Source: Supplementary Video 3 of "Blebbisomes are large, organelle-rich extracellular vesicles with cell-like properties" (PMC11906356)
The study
The authors examine exceptionally large membrane-enclosed vesicles found in cultures of human and mouse cells. They use live imaging, electron microscopy and biochemistry to ask how these vesicles form, what they contain and how they behave.

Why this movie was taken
It is part of the basic description of these vesicles in culture beside cells. It is a single-panel, transmitted-light DIC (differential interference contrast) time-lapse with no fluorescent marker; grey shading reflects optical relief, not a labelled molecule. The green arrow marks the nucleus of a cell and the magenta arrowhead marks the large vesicle; both are drawn-on annotations. The caption gives no cell line, substrate coating or treatment for this movie. The field is 106 × 64 µm. The video covers 10.4 h in 111 frames, so about 5.7 min per frame if evenly spaced; no clock is printed.

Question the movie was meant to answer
What do the shape, surface and position of the large vesicle do over several hours, and how does this compare with the nearby cell?

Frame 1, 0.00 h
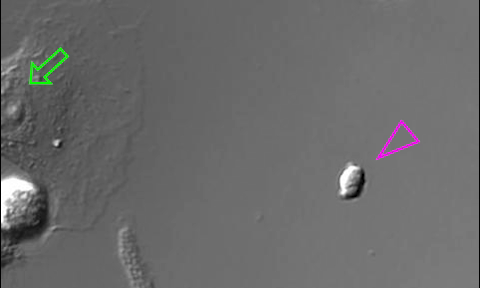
The system pairs an adherent cell with a large, membrane-enclosed vesicle lying alone on the substrate. A spread cell of this kind normally keeps a thin lamella in motion: actin polymerises at its margin and flows rearward, adhesions anchor it, and myosin pulls the body along. Here the cell has a broad, flat lamella reaching about 15 µm beyond the organelle-rich region around its arrowed nucleus, where a rounded relief is probably a nucleolus. Faint ridges near its margin suggest ruffles or folds, though one frame cannot show whether they move.

The vesicle sits roughly 45 µm beyond that margin with no visible connection to it. At about 6 by 8 µm it rivals a small cell, far exceeding typical exosomes (around 0.1 µm). Its strong relief indicates a thick, refractile body standing up from the substrate, and its uneven, lobed outline suggests surface bulges rather than a smooth, tense sphere. DIC cannot reveal its contents, or whether it has a nucleus.

A thick, rounded granular body beside the cell is probably another cell, perhaps mitotic, dying or poorly attached; a granular strip nearby may be part of another cell. The test is whether the detached vesicle reshapes its surface or moves by itself, or stays passive while the cell remodels.

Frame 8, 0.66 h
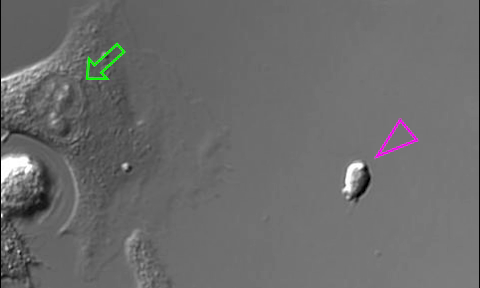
The cell is migrating toward the vesicle, while the vesicle reshapes without travelling. The nucleus, now clearly bounded and containing two probable nucleoli, advances about 11 µm relative to stationary specks on the substrate, roughly 17 µm/h. The thin leading lamella stays ahead of it and changes outline between frames, consistent with actin-driven protrusion coupled to forward movement of the cell body. The gap to the vesicle shrinks from about 45 to 25 µm through the cell's advance alone, since the vesicle's small shift matches that of the specks.

The vesicle changes from an oval to an angular, pointed form by 0.38–0.47 h, then elongates again with short projections at one end. Such rapid reversal suggests an active, perhaps actomyosin-driven cortex, but rocking of an irregular, loosely attached body could contribute.

The rounded neighbour stays behind as a cleared, arc-edged zone opens beside it; faint folds there may be its own lamella.

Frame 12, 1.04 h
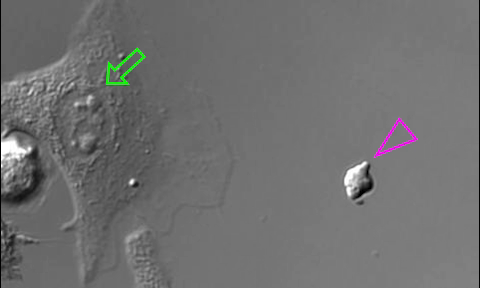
The migrating cell brings its body forward while its front pauses, withdraws and re-extends. The leading margin pulls back roughly 5 µm by 0.76–0.85 h, then recovers that distance by 1.04 h as a smooth, thin sheet with a crisp, scalloped edge, so the gap to the vesicle is still about 25 µm. Meanwhile the nucleus advances about 8 µm relative to the substrate specks. This fits cycling actin protrusion and adhesion at the front, with contractile or rear forces moving the nucleus. The arc beside the rounded neighbour straightens, leaving a small tethered spur: it is probably the migrating cell's own trailing margin peeling away.

The vesicle stays within about 1 µm of its place but keeps remodelling. It extends a narrow lobe at one end by 0.76 h, becomes compact and knobbly, then forms a point at the opposite end. Projections shifting between sites make simple rocking less likely and favour local, perhaps bleb-like, cortical activity without net migration.

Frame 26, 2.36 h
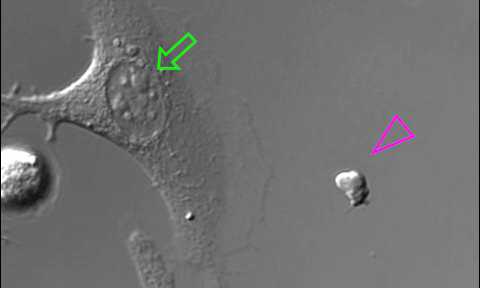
The cell is releasing its rear while its front keeps advancing. One trailing tail thins to a narrow strand by 1.70 h, its far end has let go by 1.89 h, leaving a club-ended stalk, and it is absorbed by 2.08 h. This fits adhesion failure followed by contractile recoil. The remaining trailing arm narrows between smooth concave edges, with short tethers where attachment persists, supporting the peeling-margin reading. The lamella gains about 9 µm, cutting the gap to the vesicle to roughly 14 µm, and the nucleus advances about 12 µm, slower than at first. The nucleus also rotates: its paired nucleoli swing through about 90° by 1.89 h. In other migrating cells, dynein–microtubule pulling and actin flow can produce such torque.

The vesicle remains within about 2 µm of its place but cycles from a spindle to a smooth dome, then extends a rounded bud toward the cell at 2.17 h. By 2.36 h it has a broad lobe and a knobbly end with fine, spike-like projections. The bud strengthens the bleb interpretation; the spikes may be retraction fibres or thin protrusions.

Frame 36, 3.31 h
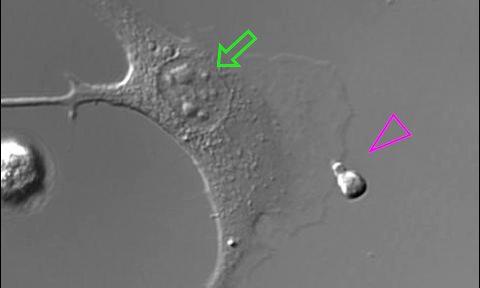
The migrating cell's lamella makes contact with the vesicle, lets go and returns, while the vesicle hardly moves. A tongue of lamella closes the remaining 14 µm and meets the vesicle's near side at 2.74 h. It withdraws within one interval to stand a few micrometres short, then advances again and meets or slips under the near lobe between 3.12 and 3.31 h; DIC cannot tell contact from overlap. Cycles of actin protrusion and withdrawal would explain this brief first touch. The nucleus follows by about 13 µm, so front and cell body are again advancing together. Behind it, the trailing arm thins by 2.65–2.84 h into a straight, even strand that looks taut. Short side spikes at its base hold their place while the body moves on, so they probably mark residual adhesions resisting contractile pull.

The vesicle remains within about 1 µm of its place, passing through angular and multi-lobed forms. A fine spike on the side away from the cell appears by 2.65 h, before the first touch. A small beaded projection toward the cell appears at 3.12 h and persists at 3.31 h, when the main body is smooth and round. Contact may have influenced the later projection, but the earlier reshaping began with the cell far away, so contact is not needed to drive it.

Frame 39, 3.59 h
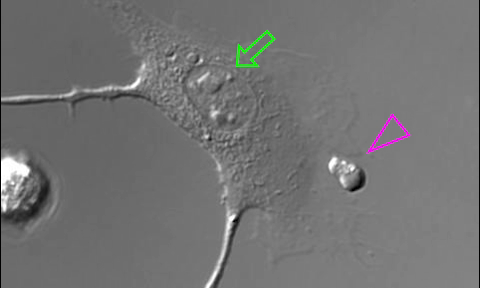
The cell now advances around or beneath the vesicle instead of pushing it ahead. Its lamella passes on both flanks, gaining roughly 10 µm on one between 3.31 and 3.50 h, so the front lies beyond the vesicle; its edge is too faint to trace fully by 3.59 h. Local actin polymerisation probably drives this burst. DIC cannot tell whether the vesicle rides on the lamella or is skirted by it.

The nucleus follows by about 6 µm, near 20 µm/h. Behind it, a broad trailing flank collapses into a second taut strand as a refractile granule at its base is drawn about 5 µm bodyward. This fits rear contraction while distal adhesions hold.

The vesicle stays within about 1–2 µm but goes from round body with beaded projection to teardrop at 3.40 h, then to a lumpy, two-lobed form. The projection shortens and broadens only gradually. Single blebs in other cells retract over about 1–2 min (PMC4632591), so this one is either a longer-lived protrusion or a site of repeated blebbing, and the passing lamella could now deform it. The rounded neighbour shifts about 3 µm without spreading, suggesting weak attachment.

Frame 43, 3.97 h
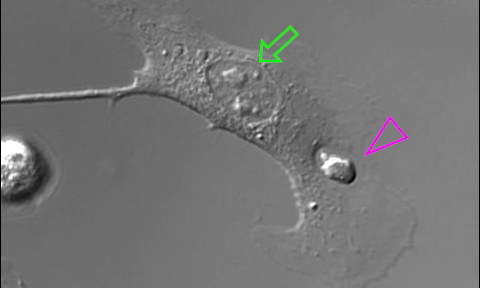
The cell completes one of its rear detachments and redirects its front along one flank of the vesicle. The second trailing strand has let go by 3.69 h, recoiling into a short stalk with a bulbous tip, and is absorbed by 3.78 h. Such fast recoil shows that it carried tension against a distal attachment. The concave margin then sweeps about 15 µm forward as granular cytoplasm moves into the region beside the vesicle. Ahead of it a thin, clear fan spreads, its far edge gaining roughly 9 µm after 3.69 h. Rear release probably freed membrane and lowered resistance to actin-driven protrusion, although this flank was already extending.

The other strand holds and straightens as one side spike disappears, fitting stepwise loss of residual adhesions. The nucleus advances about 5 µm.

The vesicle shifts roughly 2 µm toward the cell body, opposite to the cell's advance, perhaps drawn by rearward lamellar flow. It tapers to a point by 3.78 h, then becomes compact and knobbly. With thick cytoplasm now against its near side, intrinsic reshaping can no longer be separated from deformation by the cell.

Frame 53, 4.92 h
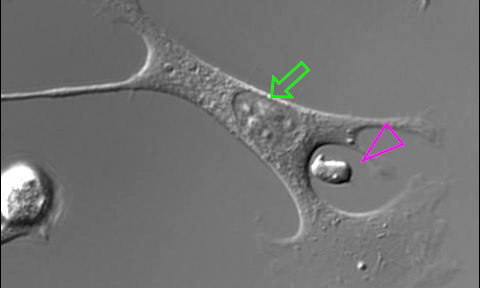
The migrating cell splits its front into two competing arms and withdraws the lamella between them, leaving the vesicle outside in a clear bay. Thin sheets flank the vesicle until about 4.25 h. One side margin is taut by 4.44 h, the bay opens by 4.63 h, and by 4.92 h that arm is a narrow process while the other stays a broad fan. The smooth concave rims suggest actomyosin tension between remaining adhesions. A refractile granule moves about 15 µm into the broad fan by 4.44 h, by transport or cytoplasmic flow. The nucleus then advances within the narrowing body, about 9 µm in all, while the trailing strand holds.

The vesicle shifts about 2–3 µm toward the cell body after 4.44 h, against its advance, so withdrawing lamella probably drags it. It goes from compact to multi-lobed to oblong. The reopened space shows no lasting engulfment and makes squeezing by surrounding cytoplasm a less sufficient explanation for reshaping, though its near side remains beside the cell.

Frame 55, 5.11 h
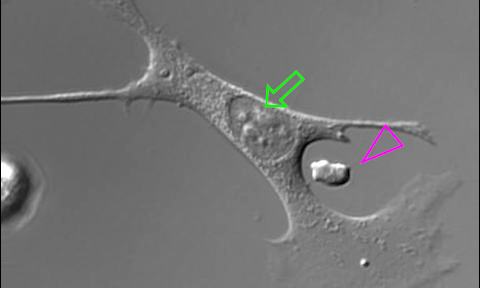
The cell pauses its forward movement and slackens back slightly, while retraction clears the space around the vesicle. Its nucleus slips about 2 µm rearward against a fixed substrate speck, and the bay's rim withdraws about 1.5 µm. A fine strand, roughly 10 µm long, crosses the bay at 5.01 h and recoils to a stub by 5.11 h. The narrow arm's terminal sheet collapses into a thin process as the broad fan keeps extending, so protrusion is probably concentrating there while the rear strand still holds the body.

The vesicle now stands clear of the cell along most of its outline and does not follow the receding rim, so any earlier drag has weakened. One near corner still appears to reach the rim, so a residual link cannot be excluded. It still shifts from a tapered to a blocky, knobbly shape, again favouring its own cortical activity, though rocking or a local pull remains possible.

Spikes lengthen beside the rear strand without margin retreat, so these are more likely filopodia than retraction fibres. The rounded neighbour moves about 5 µm away with a thin skirt, suggesting limited spreading of its own.

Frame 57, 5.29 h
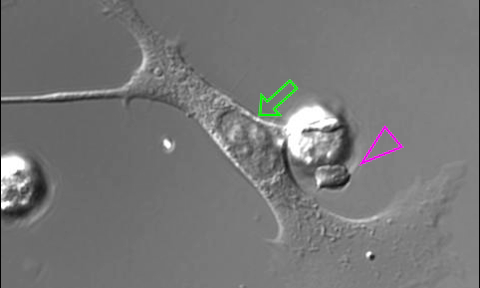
The migrating cell gives up its narrow front arm, and a rounded body, probably a floating cell, lands beside it. The arm's tip recoils about 8 µm by 5.20 h, leaving a taut process with a small knob, and no arm extends beyond the new body at 5.29 h, so it has withdrawn further. With that forward anchor lost, the cell body straightens between the rear and the persistent broad fan. The nucleus slips about 4 µm and elongates along this axis, probably through rebalanced tension, while the rear strand holds and its side spikes shorten.

The newcomer, about 14 µm across, appears within one frame and holds far more volume than the thin arm could supply, so arrival from the medium fits better than arm collapse.

The vesicle barely moves and keeps its blocky form, but by 5.20 h its near corner draws out into a fine point that continues as a strand about 2 µm long to the cell rim. The retreating rim has probably stretched a remaining point of contact into a thin tether, either a vesicle process or a retraction fibre from the cell.

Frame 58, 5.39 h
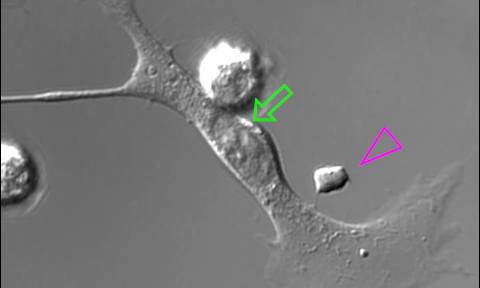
The rounded newcomer is only loosely held: within one frame interval it moves about 24 µm, from beside the vesicle to the cell's flank near the nucleus. This supports arrival from the medium. Drifting or rolling is likelier than crawling at that speed, though the cell's recoiling arm may have pulled it if the two were attached.

With the newcomer gone, the narrow arm is seen to have been fully absorbed. The cell margin now bulges smoothly around the nucleus, so the front is reduced to the broad fan, while the rear remains forked into the taut strand and a thicker granular arm. Radial ridges stand out more at the fan's edge, suggesting ruffling, with little net advance.

The vesicle shifts less than about 1 µm despite the large body leaving its side, so it is probably anchored. It stays blocky with sharper corners. The strand from its pointed corner to the cell rim is still there and has lengthened to about 3 µm as the rim recedes, strengthening the tether reading, although a retraction fibre from the cell could look the same.

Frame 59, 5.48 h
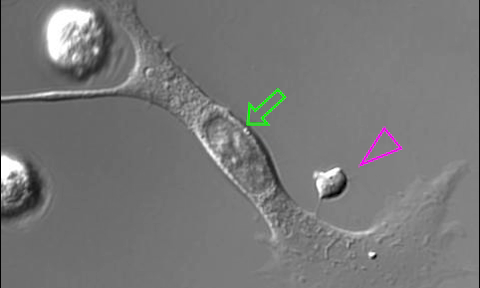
The cell stays stretched between its forked rear and its broad fan while the rounded newcomer moves off again. Within one interval the newcomer travels about 34 µm to the cell's opposite side, beside the rear strand. Passing over an adherent cell this fast again suggests drifting or rolling. The cell's flank is left smooth, and the uncovered nucleus is a long ellipse lying along the cell axis, probably confined by cortical tension. The rear strand stays taut and the fan gains little ground, although its refractile granule moves about 2 µm forward.

The vesicle changes from blocky to rounder, with a small knob on its near side and a tapered base, while its centre shifts less than about 1 µm. The faint strand is now clearer, joining the tapered base to the cell rim. As the rim recedes about 1.5 µm, the base moves about 1 µm with it, so the strand is probably a load-bearing link. Pulling could explain the taper, but less readily the knob, which better fits local cortical bulging.

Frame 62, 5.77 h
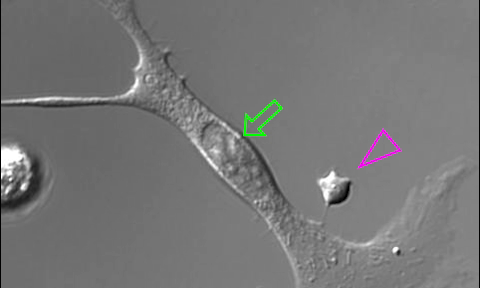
The cell reshapes its front: its outer flank, opposite the vesicle, peels away while material keeps moving into the broad fan. The ragged, spiky margin at the fan's base shrinks to a stub by 5.67 h and is a smooth concave edge by 5.77 h, withdrawn about 8 µm, fitting adhesion loss under actomyosin tension. The refractile granule travels about 5 µm deeper into the fan, but the nucleus does not advance. The taut strand and the thicker granular arm at the rear both persist, so both probably hold the body back. The rounded newcomer has left the field by 5.58 h, as expected of a floating cell.

The vesicle replaces its single knob with a crown of several points by 5.77 h, favouring local cortical activity. It shifts only about 1.5 µm, alongside the cell rim. The tether swings but persists, ending on a small peak of the rim, which supports a pulling link.

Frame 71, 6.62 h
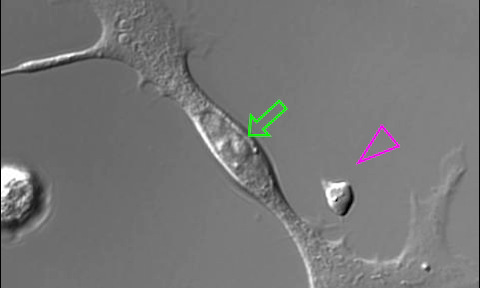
The cell is becoming bipolar: its former rear is spreading into a second, competing front. The thick granular arm, which I had read mainly as a rear tether, widens steadily into a broad sheet with fine, ruffled margins. Two round, probably vacuolar bodies shift about 11 µm into it, and the taut strand's attachment to the cell moves with them. Actin-driven spreading and cytoplasmic flow probably drive this. The nucleus advances about 3 µm until 6.15–6.24 h, then backs up by a similar distance by 6.62 h, while the taut strand still holds. The balance of traction therefore probably begins to tip before that strand fails. The neck between nucleus and original fan roughly halves in width. The fan's inner margin recedes about 3–4 µm and its outer part thins into a ragged arm, though its granule still travels about 7–8 µm outward. Opposing traction at the two ends probably stretches the body.

The vesicle shifts only about 2 µm, roughly with the receding rim. Its crown gives way to a hooked projection at 6.05 h, then a cupped body and finally a teardrop. The tether pulls up a rim peak and draws the base to a point by 6.43 h; by 6.62 h the base is blunt, the strand barely detectable and the peak a curled spur, suggesting weakening or release.

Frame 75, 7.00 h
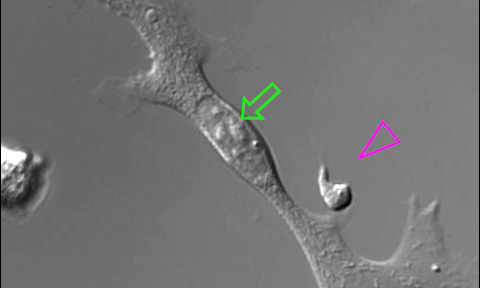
The cell loses its last rear anchor and quickly turns the freed side into a new protrusion. The taut strand recoils by 6.71 h to a short stalk with a bulbous tip, leaving a fine thread that is probably a retraction fibre, and is absorbed by 6.81 h. The margin it pulled on snaps inward, and the adjoining flank spreads a thin, ruffled sheet about 11 µm outward by 7.00 h, probably through actin polymerisation. The original fan's ragged arm withdraws about 12 µm, mostly after 6.81 h. The nucleus continues toward the former rear, by another 3–4 µm, so the balance of traction keeps tipping that way.

The vesicle's centre shifts less than about 1 µm, yet it grows a fingerlike projection, 5–6 µm long from 6.81 to 7.00 h and pointing away from the rim beneath it. Tether pull cannot easily explain that direction, and its persistence fits a cytoskeleton-supported protrusion better than a brief bleb. The rim sends a thin, ruffled sheet to and beneath the vesicle's base by 6.90 h and narrows to a peak there by 7.00 h, so contact is restored whether or not the old tether survived.

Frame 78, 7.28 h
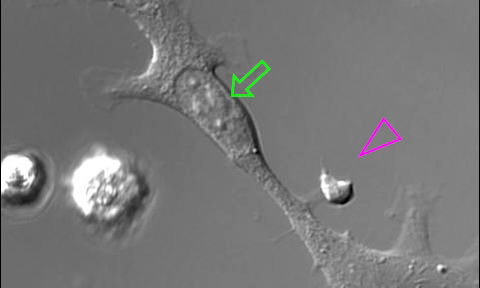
The migrating cell's body is moving away from the vesicle. Its nucleus shifts about 7–8 µm into the broad former rear, where it looks fuller and more clearly bounded, so constriction has probably eased. Behind it the neck lengthens and narrows, with fine side spikes that may be retraction fibres. The side arm extends a thin, ruffled sheet about 3 µm farther, while the spur on the original fan thins and fades. These changes support traction tipping toward the former rear.

The vesicle stays within about 1 µm of its place. Its finger shortens to a small, fine-tipped point, and the body becomes angular and cupped, so the finger was dynamic and outlasted a typical brief bleb. The rim peak beneath it collapses by 7.09 h, when no strand is visible, but a strand about 5 µm long joins the vesicle to the neck by 7.19 h and persists. It meets the cell at a new place, so it is probably drawn out from the recent contact, though a shifted older link is possible.

A rounded body, probably another floating cell, appears at 7.19 h; a similar one, probably the same, lies about 67 µm away by 7.28 h. The rounded neighbour, if it is still the body at the field edge, bears a bud at 7.19 h, then looks smooth, suggesting blebbing.

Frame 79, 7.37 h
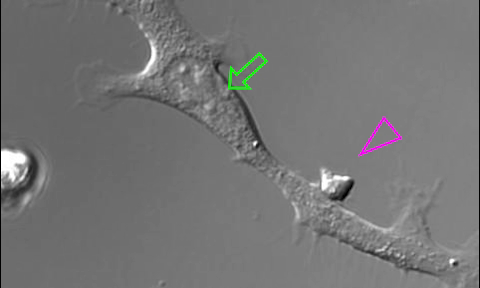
The cell lets go along the original fan's outer side, and the freed cytoplasm snaps into a narrow cable. Within one interval that margin sweeps roughly 10 µm inward, leaving fine spikes across the vacated ground, probably retraction fibres. Sudden adhesion loss under actomyosin tension would straighten the cell between its remaining anchors in this way. The far end apparently still holds: its refractile granule moves about 3 µm outward. Meanwhile the nucleus shifts about 3 µm the other way, so the cell remains under opposing pulls.

The straightening carries the neck roughly 5–7 µm sideways to the vesicle's base, yet the vesicle's centre shifts only about 1 µm. The cell has therefore met the vesicle, which is probably held by the substrate as well as by the strand, now only a short link. The vesicle turns from cupped to blocky and sharp-cornered, but renewed contact could contribute.

The large rounded body beside the cell leaves within the interval, fitting a floating cell.

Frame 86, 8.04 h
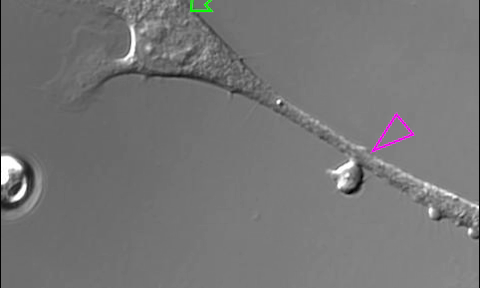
The migrating cell commits to its former rear, turning the original fan into a retracting tail. Its nucleus travels 10–12 µm that way, while the thin side sheet ahead spreads roughly 8 µm outward, fitting actin-driven protrusion. Behind it, the ruffled side arm is absorbed by 7.75 h and the neck tightens into a straight cable about 3 µm wide. The distal fan still flares at 7.85 h but is replaced by a tapered cable at 7.94 h, so its anchors there probably failed. By 8.04 h this part is thicker and bears round bulges, probably blebs from contraction, though shedding cannot be excluded.

The straightening cable sweeps roughly 10 µm sideways past the vesicle, which shifts only about 3 µm. The vesicle straddles it at 7.85 h, then lies on its other side, still touching it by a short stalk. It therefore probably has only a small or flexible substrate attachment. It rounds before the crossing and carries a fine side projection afterward, but cable pull or rolling could contribute.

The rounded neighbour, if it is the same body, has lost its granular look and buds: from 7.66 h it is a smooth sphere with one large refractile inclusion that hardly changes, so it has probably died.

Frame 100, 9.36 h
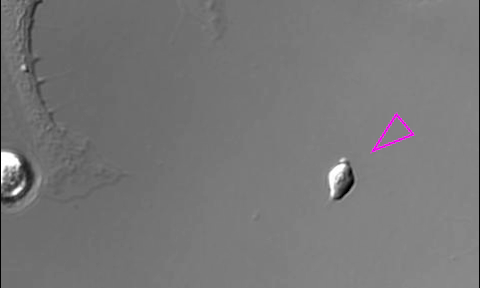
The cell finally frees its tail, leaving the vesicle behind. Within one interval, by 8.13 h, the cable recoils to a short, thick stump covered in bulges, and by 8.23 h its end has travelled more than 70 µm and is blunt. Its last distal anchor probably failed under actomyosin tension. The bulges are drawn in and no shed fragments remain in view, which favours the reading of them as blebs. The cell body then leaves the field by 8.51 h, while a ruffled side sheet advances about 12 µm beside the rounded body at the field edge. Behind it, the margin becomes concave and spiky, fitting tension between retained adhesions. Another thin lamella enters by 9.17 h, from this cell or another.

The vesicle's link has broken, yet the huge recoil displaces it only 2–3 µm, and it drifts back about 2 µm by about 9 h, as expected of a flexible substrate attachment that outlasts the link. Fine filaments reach out from its ends at 8.79 and 9.17 h and may help anchor it. With no visible cell contact for over an hour, it goes from knobbly to teardrop, lobed, rounded, spindle-like, then oval with a small end knob. Continued pulling by the cell cannot explain this. An active cortex of its own is now the likelier cause, though rocking may contribute, and reshaping still produces no net migration.

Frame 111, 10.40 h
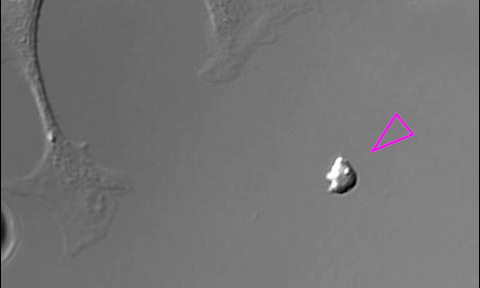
The vesicle keeps reshaping without net migration more than two hours after its last visible cell contact. It changes from a spindle to a blocky form by 9.74 h and an oval with an end knob by 9.83 h, then gains several lobes by 10.02 h. At 10.40 h it has a point and small knobs clustered on one side, while its centre has shifted only about 1 µm. This again favours its own contractile cortex, with local blebs or protrusions, over simple rocking; DIC cannot identify the driving molecules.

The nearby side arm becomes a taut shaft ending in a fan. A granule travels about 16 µm toward the fan, then stalls at its base after 10.02 h, fitting cytoplasmic flow or transport. The fan's far edge advances about 12 µm, while its inner margin turns concave as the rounded body moves away. The second lamella gains about 9 µm and spreads ruffled folds sideways. Cells thus couple reshaping to advance, whereas the vesicle reshapes in place.

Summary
An adherent cell moves by coupling protrusion, adhesion and rear release, while an isolated vesicle of about 6 by 8 µm reshapes in place. The cell's thin lamella crossed about 45 µm, first touched the vesicle at 2.74 h, withdrew, and met it again at 3.12–3.31 h, by which time the nucleus had followed by about 40 µm. The lamella then passed around or under the vesicle (3.5–4.25 h) and withdrew, leaving the vesicle uningested in a clear bay by 4.92 h. A fine strand linked vesicle and cell from about 5.2 h; contact later lapsed and re-formed. From 5.8 h the cell's rear spread into a second front, and the nucleus began to back up after about 6.2 h. The taut rear strand recoiled by 6.71 h, and the original front became a tail that snapped away by 8.13–8.23 h. Actin-driven protrusion and actomyosin tension probably power these steps. The vesicle cycled through lobes, points, knobs and a finger 5–6 µm long (6.81–7.00 h), including more than two hours after the link broke.

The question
The vesicle changes shape repeatedly and reversibly between many sampled frames. Its surface alternates between smooth domes, angular corners, lobes and projections, yet it strays only about 5 µm and ends about 2 µm from its start relative to a substrate speck. The cell instead travels tens of micrometres, reverses and leaves view. The movie answers the descriptive question clearly for this one pair, but the cause of reshaping only partly. Frames at 0–2.65 h and 8.13–10.40 h are strongest, because no cell visibly touches the vesicle. Those at 2.7–8.0 h are confounded by contact or tether pull. Blebs in other cells retract over 1–2 min (PMC4632591), so frames 5.7 min apart sample different surfaces rather than following single blebs. An active cortex is likely, but DIC shows no molecules and rocking may contribute.

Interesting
1. The vesicle's projected area stays near 36–45 µm² whenever it is clear of the cell, and it remains active for 10 h, suggesting an intact membrane and its own energy supply. In the study's raptinal movie, a treated vesicle shrinks and slows while its DMSO control keeps reshaping, so sustained reshaping probably needs an intact vesicle. A commentary on these vesicles reports mitochondria that keep their membrane potential and make ATP (PMC12540046). I am moderately confident. Image F-actin, myosin II and an ATP sensor in isolated vesicles, then inhibit myosin, actin assembly, glycolysis or mitochondrial respiration.

2. The vesicle stays nearly in place through lamellar passage, tether pull and a tail recoil of over 70 µm, after which it drifts back about 2 µm, so a small, flexible substrate attachment probably outlasts its cell link. The same commentary calls such vesicles motile (PMC12540046), so strong attachment may be what holds this one. Anchoring is fairly certain; its nature is not. Stain integrins and paxillin, use interference reflection or TIRF microscopy, and vary the coating. Membrane and actin labels would show whether the strand is a vesicle process or a cell retraction fibre.

3. The cell's rear began spreading, and its nucleus began to reverse, before the taut strand failed. Strand release may therefore reinforce a polarity switch rather than start it. The sequence is clear but causality is uncertain, as this is one cell. Sever strands by laser while imaging Rac and RhoA sensors and traction forces.

